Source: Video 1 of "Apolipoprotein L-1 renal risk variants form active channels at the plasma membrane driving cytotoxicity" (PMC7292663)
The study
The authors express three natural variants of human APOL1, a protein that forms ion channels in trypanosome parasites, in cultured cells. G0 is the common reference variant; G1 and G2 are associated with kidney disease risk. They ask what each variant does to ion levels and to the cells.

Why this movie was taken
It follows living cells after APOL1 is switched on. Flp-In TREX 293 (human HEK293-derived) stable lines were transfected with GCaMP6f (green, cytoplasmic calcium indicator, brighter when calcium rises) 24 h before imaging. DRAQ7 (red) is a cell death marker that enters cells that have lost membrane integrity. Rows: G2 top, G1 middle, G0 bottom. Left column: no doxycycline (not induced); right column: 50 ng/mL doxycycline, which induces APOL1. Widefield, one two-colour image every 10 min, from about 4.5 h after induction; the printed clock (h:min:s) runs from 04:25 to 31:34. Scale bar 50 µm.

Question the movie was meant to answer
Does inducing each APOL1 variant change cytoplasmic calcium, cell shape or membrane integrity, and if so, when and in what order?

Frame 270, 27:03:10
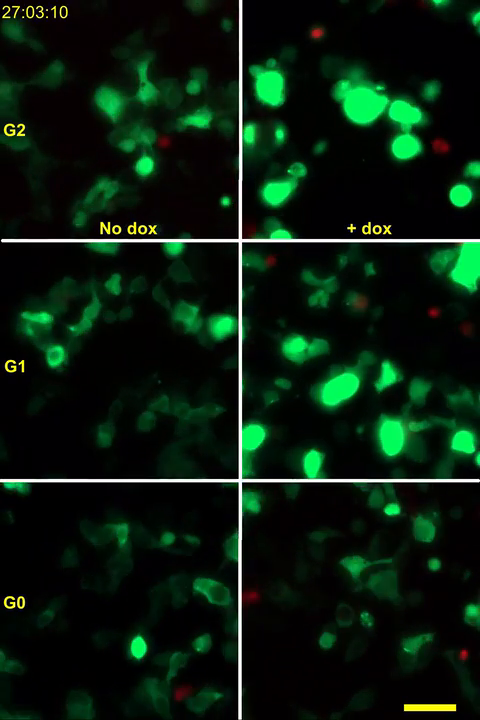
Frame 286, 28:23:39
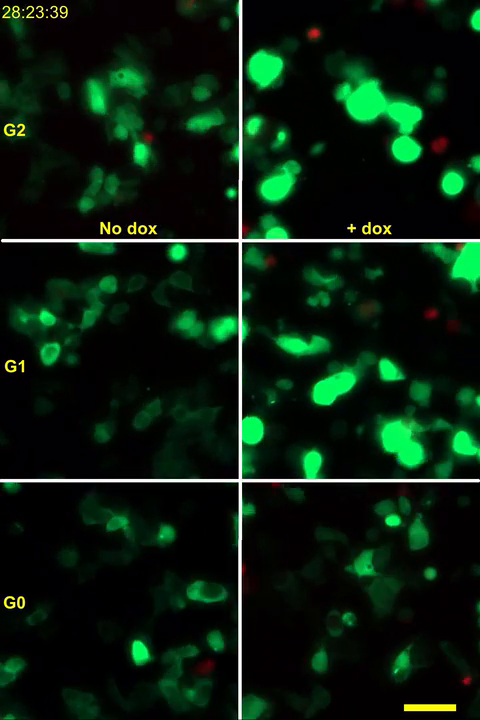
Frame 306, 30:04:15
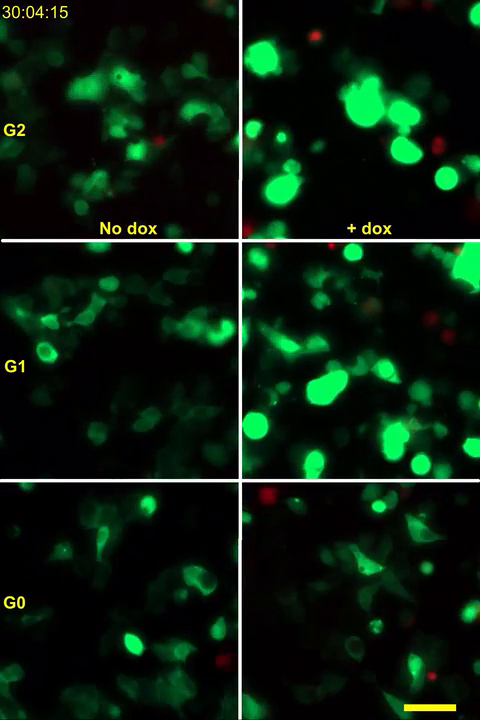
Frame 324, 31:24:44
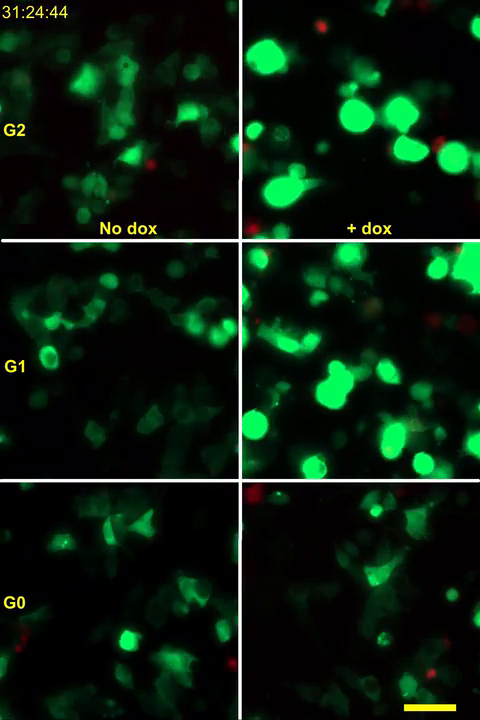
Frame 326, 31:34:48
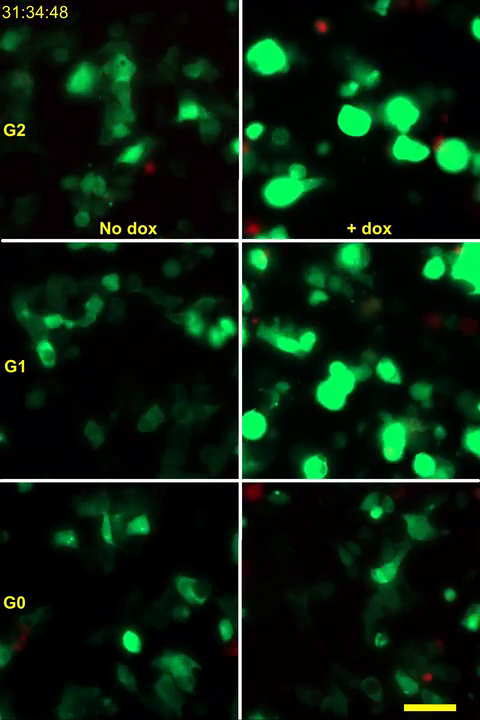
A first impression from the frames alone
Loose round cell appears to swell quickly in the last 1.5 h without losing indicator. Seen: from about 26:12 to 30:04 the ball is small and roughly constant. By 30:54 and especially 31:24–31:34 it is clearly wider, with a fairly crisp rim, a slightly paler interior at some times and no obvious DRAQ7 inside. Inference: this could be a terminal fast-swelling phase after hours of stable rounding, as expected when pumps fail and sodium and water enter. The crisp rim argues against simple defocus, but widefield cannot exclude it. The DRAQ7 at its margin belongs to a body it has moved onto.

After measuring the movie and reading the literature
One loose G2 cell widens; cause untested
One detached round human cell making the G2 kidney-risk variant of APOL1, out of 12 bright bodies followed, becomes about 40% wider in the last 80 minutes, mostly in one 10-minute step; swelling of such cells is already published, and why this one jumped could not be tested.

Cells making the G1 or G2 form of APOL1 take in sodium and calcium, round up, swell and burst. The first reader singled out one loose G2 ball that seemed to swell at the end without losing its calcium indicator.

What cannot be tested comes first. The green core is at the display ceiling throughout, so indicator retention or dilution cannot be measured. There is no z-stack, no osmotic or low-sodium arm, and the movie ends before any lysis.

What is seen: one of 12 bright bodies followed in the induced G2 and G1 panels enlarges abruptly (1 of 6 G2, 0 of 6 G1). Its apparent diameter is 22-23 µm for about five hours, 24-26 µm from 30:24 to 31:14, then 31.0 and 32.5 µm in the last two images. Repeated frames do not explain this, because the clock advances.

Focus is disfavoured, not excluded. Two earlier focus changes of this ball moved its halo about 2 px and its fitted edge by at most 0.15 px; the last step moved every level by 2.5-3.5 px. A clip-aware model with the old radius fits poorly. Against this, the edge softened, an 11% one-frame jump reversed at frame 268, field haze rose slightly, and the ball touched a dead body at that moment. A crisp rim is weak evidence here, since clipped disks look crisp.

The claim of no DRAQ7 inside needs correction. Faint red centred in the ball rises from about 5 to 27 grey levels over roughly 2.5 h before the step, and is absent from the other 11 bodies. Weak dye entry, a stuck dead fragment (a red spot also appears within a green G1 body) and spill-over remain about equally possible.

Elsewhere, one of two cells in Figure 6-video 1 enlarges quickly before lysis. In Video 2, none of five usable cells gained 20% in the last hour, and none showed red before green was lost. A general terminal phase is therefore not supported, and pump failure is untested inference.

The paper reports swelling, lysis, low-sodium rescue, and DRAQ7 only after lysis; Figure 3, built from this movie, plots calcium, not size. Channel-dependent swelling is also known from VX-147 work, and dye entry before protein loss from pyroptosis.

Verdict: probably one real ballooning cell, an ordinary case. Only the weak early red merits a look in raw data.

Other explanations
1. Vertical movement or defocus of a floating ball, about 20%. For: softer edge, sideways shift of 5 px, reversible jump at frame 268. Against: needs fitted blur of 4-5 px with 2-5 fold more brightness, and fits poorly.
2. Brightening in a clipped display, about 10%. For: core clipped. Against: edge gap widens and the level-25 outline moves 3.5 px.
3. Overlap or fusion with the neighbour or red body, about 10%. For: they touch in frames 320-326. Against: the clean arc still fits a circle, residual 0.21 px.
Central red, three readings: weak DRAQ7 in this cell (35%); a DRAQ7-positive fragment stuck to it (35%; a compact red spot also lies within a green G1 body from frame 312); green spill-over or colour compression (30%). Against the last: 625 nm far-red excitation and 0 of 11 other bright bodies; but true brightness is hidden by clipping.

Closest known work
Nearest: PMC7292663 (source, opened, passages read): G1/G2 cation influx, swelling, lysis. Same: ballooning of rounded cells. Left over: size kinetics of one cell, and weak red before the step.
PMC10904047 (opened, passages read): G1 swells HEK cells by 8 h and blocker VX-147 prevents it. Same: channel-dependent swelling. Differs: fixed times, no pre-lysis step.
PMC5682879 (opened, passages read): pyroptotic macrophages, Sytox Blue entry, then swelling, with loss of cytosolic fluorophore 4-5 min after permeabilisation. Same: dye entry can precede swelling and protein loss. Differs: gasdermin pores, minutes not hours.
PMC3513597 (not opened, search opening only): review of oncosis through sodium influx and volume increase.
PMC10866943, PMC7948812 (not opened, search listing only).

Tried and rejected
Repeated frames creating the step: rejected by the printed clock. Whole-field change: rejected as the main cause, since 11 other bodies do not step up (largest gain 20 to 22 or 22 to 24 px; one G2 body falls 35 to 29 as it separates). Two G1 area jumps in a check (334 to 584 px; 369 to 519 px) were threshold joins of touching or overlapping cells when viewed; they show that thresholded area alone misleads. Red spread from the neighbouring dead body: rejected, it peaks at the ball centre. Integrated GCaMP: impossible because clipped. Free model fits at defocused frames 284 and 304 gave implausible radii of 7-8 px, so the model is supportive only. First tracking script failed and was replaced. Automatic Video 2 tracks switch objects in several tiles; only five were counted.

